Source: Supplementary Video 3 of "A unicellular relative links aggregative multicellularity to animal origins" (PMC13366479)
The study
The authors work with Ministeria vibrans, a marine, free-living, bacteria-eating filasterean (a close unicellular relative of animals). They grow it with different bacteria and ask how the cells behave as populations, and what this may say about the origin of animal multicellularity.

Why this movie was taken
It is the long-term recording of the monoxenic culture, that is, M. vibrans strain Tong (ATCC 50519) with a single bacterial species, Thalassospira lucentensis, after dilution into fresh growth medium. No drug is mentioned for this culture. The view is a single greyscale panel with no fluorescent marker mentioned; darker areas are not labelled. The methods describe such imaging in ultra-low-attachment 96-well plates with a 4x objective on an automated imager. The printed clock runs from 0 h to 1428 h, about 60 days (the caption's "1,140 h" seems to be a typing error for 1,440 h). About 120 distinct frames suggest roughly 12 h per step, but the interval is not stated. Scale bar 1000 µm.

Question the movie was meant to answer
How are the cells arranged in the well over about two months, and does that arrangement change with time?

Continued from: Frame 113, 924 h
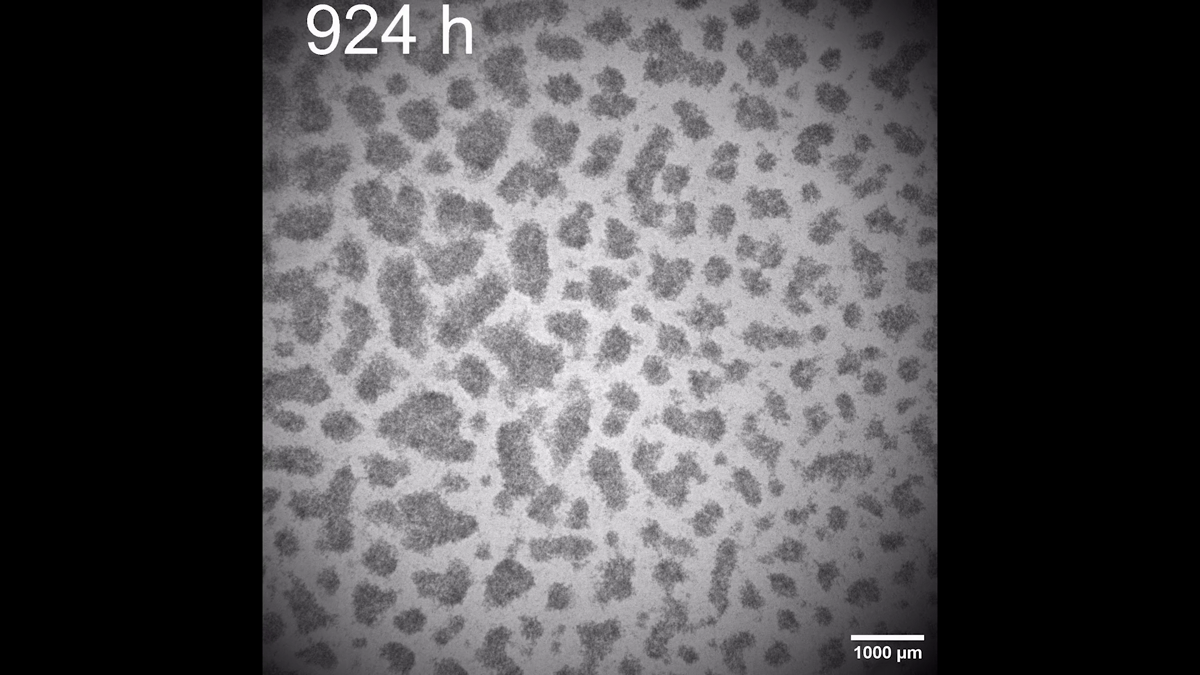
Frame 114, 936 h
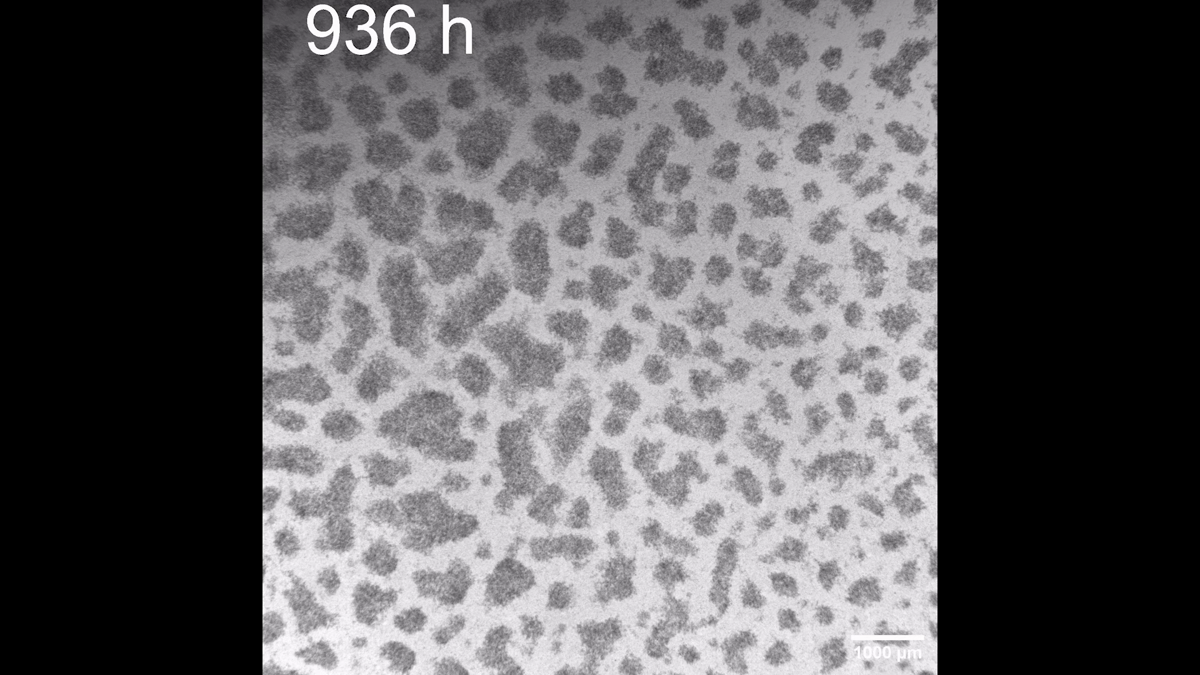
The aggregates again hold steady: over these 12 h Ministeria cells neither leave the groups visibly nor pull them closer together. Lobes, clefts, gaps and even the fine wisps match those at 924 h, including the crescent-shaped aggregate right of centre and the thin tail on the long one near the lower edge. The illumination has shifted across the whole well, so the darker upper region and paler lower one do not mean that cells have become denser or sparser there.

That sudden shift probably comes from a changed meniscus, lid condensation or plate handling. If the liquid was disturbed, even the loosest fringes stayed put, suggesting that they are held to the cores or resting firmly on the floor rather than floating freely. Measured against the medium beside them, the cores stay as dark as before the shift. The darkening seen by 912 h was therefore more than a lighting effect and has been kept, although it still cannot tell tighter packing from denser or more numerous cells.

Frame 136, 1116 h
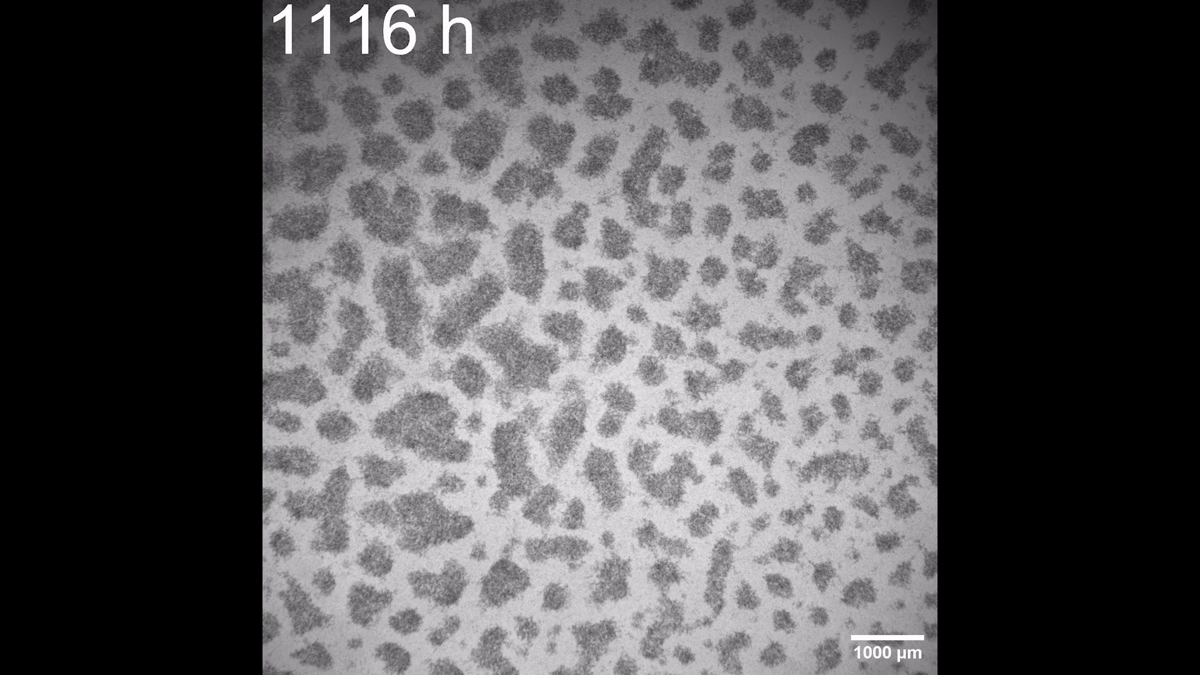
The aggregates have settled into a near-static state: over seven and a half days, Ministeria cells neither rebuild the groups nor visibly leave them. Lobes, clefts and ragged rims persist, and the crescent-shaped aggregate in the upper right keeps its notch. Even small fragments between the large groups stay beside the same neighbours, apart from a slight shift of the whole field. The drifting shade across the well is again illumination, not cell density.

Early on, the population rearranged itself within a day or two, so cell movement and net growth have probably fallen sharply, most likely because prey is scarce. Narrow gaps that closed readily around 108 h now stay open, which suggests that cells are no longer spreading across them. Their irregular outlines also fail to round up, consistent with firm attachments or a stiff shared matrix. Living but quiescent cells, slow turnover, or dead cells held in that matrix remain indistinguishable here, so 46 days of grouping shows lasting cohesion, not necessarily lasting activity.

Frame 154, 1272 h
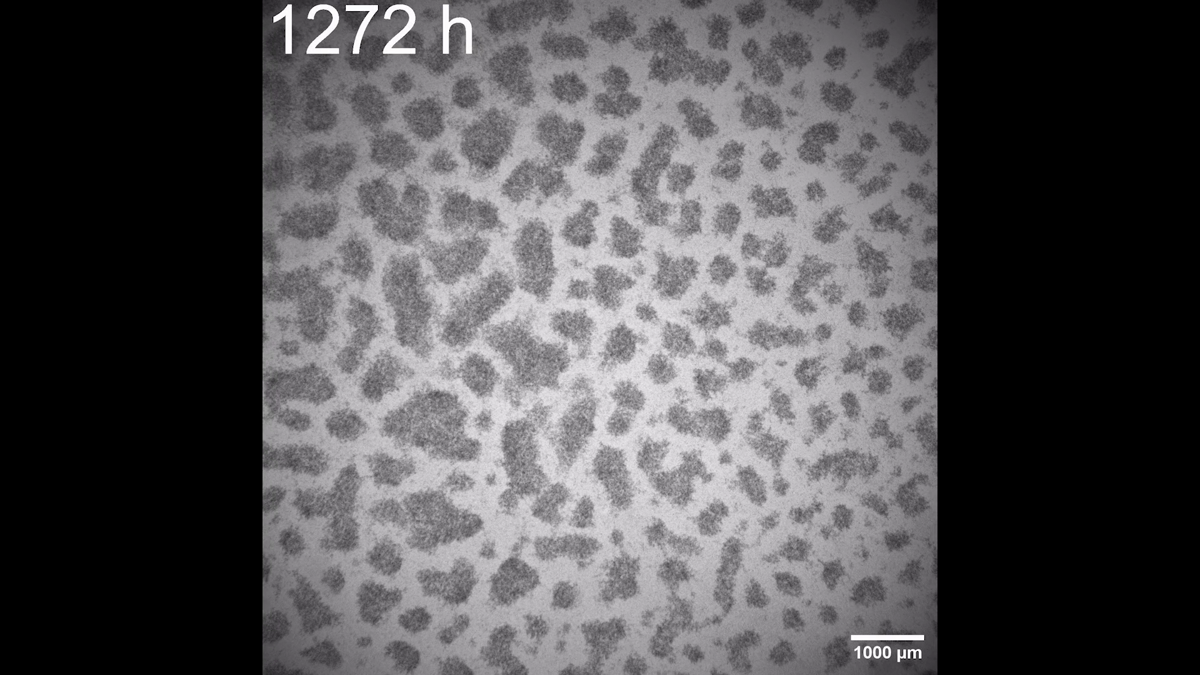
The aggregates remain essentially unchanged for another six and a half days: Ministeria cells are not visibly regrouping, spreading or leaving. The curved aggregate in the upper centre still partly surrounds its small round neighbour without fusing to it, and the thin tail on the long aggregate near the lower edge persists. Groups keep their spacing as the field jumps back and forth as one, which is plate repositioning rather than cell movement.

After 53 days, the groups neither thin nor fragment as they did around 384-720 h. Widespread death and breakdown of cells would probably pale the cores or erode their rims, so ongoing decay looks less likely. Starved but living cells holding their neighbours, perhaps within a shared matrix, fit well. Still, cells that died earlier could leave durable remains, and only a viability test or fresh bacteria could show whether these groups can resume growth.

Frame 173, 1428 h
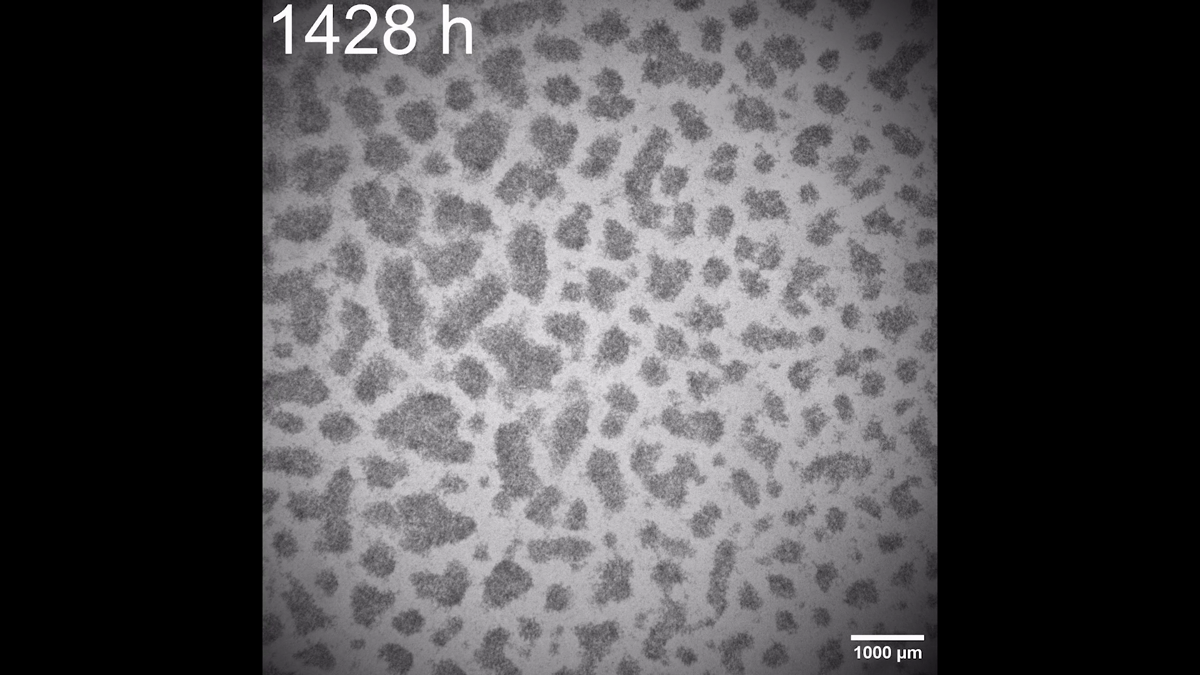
The aggregates stay in the same quiet, cohesive state to the end of the recording: over six and a half days, Ministeria cells neither regroup nor visibly leave. The large notched aggregate below centre keeps its open cleft, the ragged rims persist, and small fragments remain beside the same neighbours. The only displacement is shared by the whole field, so it is not cell movement.

Over 60 days, then, the arrangement changes mainly early. Scattered cells gather into clumps by 36 h, which merge and expand until about 120 h. The groups then pale for weeks as their margins loosen and later clear, regain part of their darkness between about 800 and 912 h, and afterwards hold nearly fixed. Cells probably assembled while prey was plentiful and stayed attached once it ran low, by arms or a shared matrix. Close grouping might help cells share trapped bacteria, survive starvation or find partners to fuse with, but that is a guess. Single cells were never resolved, so how much division adds to aggregation, and how many cells remain alive, stay open.

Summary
Ministeria vibrans feeds on Thalassospira, divides, and can probably grip bacteria and neighbouring cells with its radiating arms. After dilution at 0 h it is scattered as small clumps. By 12 h more and finer specks cover the floor, probably settling cells, and by 24 h only a fine grain is left, while the medium darkens, possibly because the bacteria bloom. By 36 h, roughly a thousand clumps, mostly 70-100 µm across by the scale bar, have appeared, too quickly for division alone to be likely. Neighbours merge by 72 h and the groups expand until about 120 h, adding opaque material, probably through continued attachment and division. Growth then stalls as prey probably runs low.

From about 132 h the aggregates pale, at first without spreading. Between 252 and 540 h they also turn grainy, fray and bridge gaps, as if rim cells were easing apart. Their total darkness roughly halves from 108 to 768 h, more than spreading can explain, so bacteria are probably eaten and cells shrink, die or leave. By 720 h the bridges have thinned, leaving specks that mostly vanish by 816 h. All the cores then darken again by about 912 h, and stay nearly fixed to 1428 h, held by cell contacts or a shared sticky matrix.

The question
The movie answers this clearly at the population level: the cells go from a dispersed arrangement to lasting, irregular groups, and most of the change comes early. The 0 h and 12 h frames show dispersal, the 36-120 h frames show assembly, merging and expansion, and 132 h shows dense aggregates, some over 1 mm long by the bar. The 540 and 720 h frames show looser margins without general breakup. Most large groups at 132 h are still recognisable at 936 and 1428 h.

It answers only partly how the groups arise and persist. The companion movies help: aphidicolin-treated cells still aggregate, though into smaller, looser groups, so cells come together and division probably enlarges the result. A second recording of this strain and one of strain L27 show the same sequence within 72 h, somewhat faster. The long-term behaviour rests on one well. This movie cannot resolve single cells, separate Ministeria from trapped bacteria, measure thickness, or show which cells are alive. Absolute sizes are uncertain too, because the bar implies a field wider than a standard 96-well floor.

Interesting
1. After the early merging, joined aggregates keep their lobes and most clefts for weeks, so they behave more like a sticky solid than a fluid tissue. Cell contacts or bacterial matrix could lock them in place. I am confident of the shapes, unsure of the cause. Test: stain matrix and membranes, apply matrix-degrading enzymes, and track labelled cells.

2. Margins spread, then clear, while the cores pale for weeks and later darken together. Rim cells may forage as prey falls, then detach, die or return, and the late darkening could be regrowth on dead neighbours or a change to denser resting cells. I am fairly confident of the sequence, since the core darkness is measured against nearby medium, but not of the cell behaviour. A companion close-up shows two cells fusing beside aggregates, so mating is another possible use of grouping. Test: high-magnification imaging with a viability dye, and adding bacteria at 540 or 912 h.

3. Clumps are the same size on both sides of the well until 60 h, then become larger and fewer on one side during merging, about twofold in median area by 132 h, and that difference lasts. Since the clumps start alike, a difference in merging, perhaps from liquid flow or a tilted floor, is more likely than uneven seeding, but this is a guess. Test: vary seeding density, mix or rotate plates, and compare replicates.

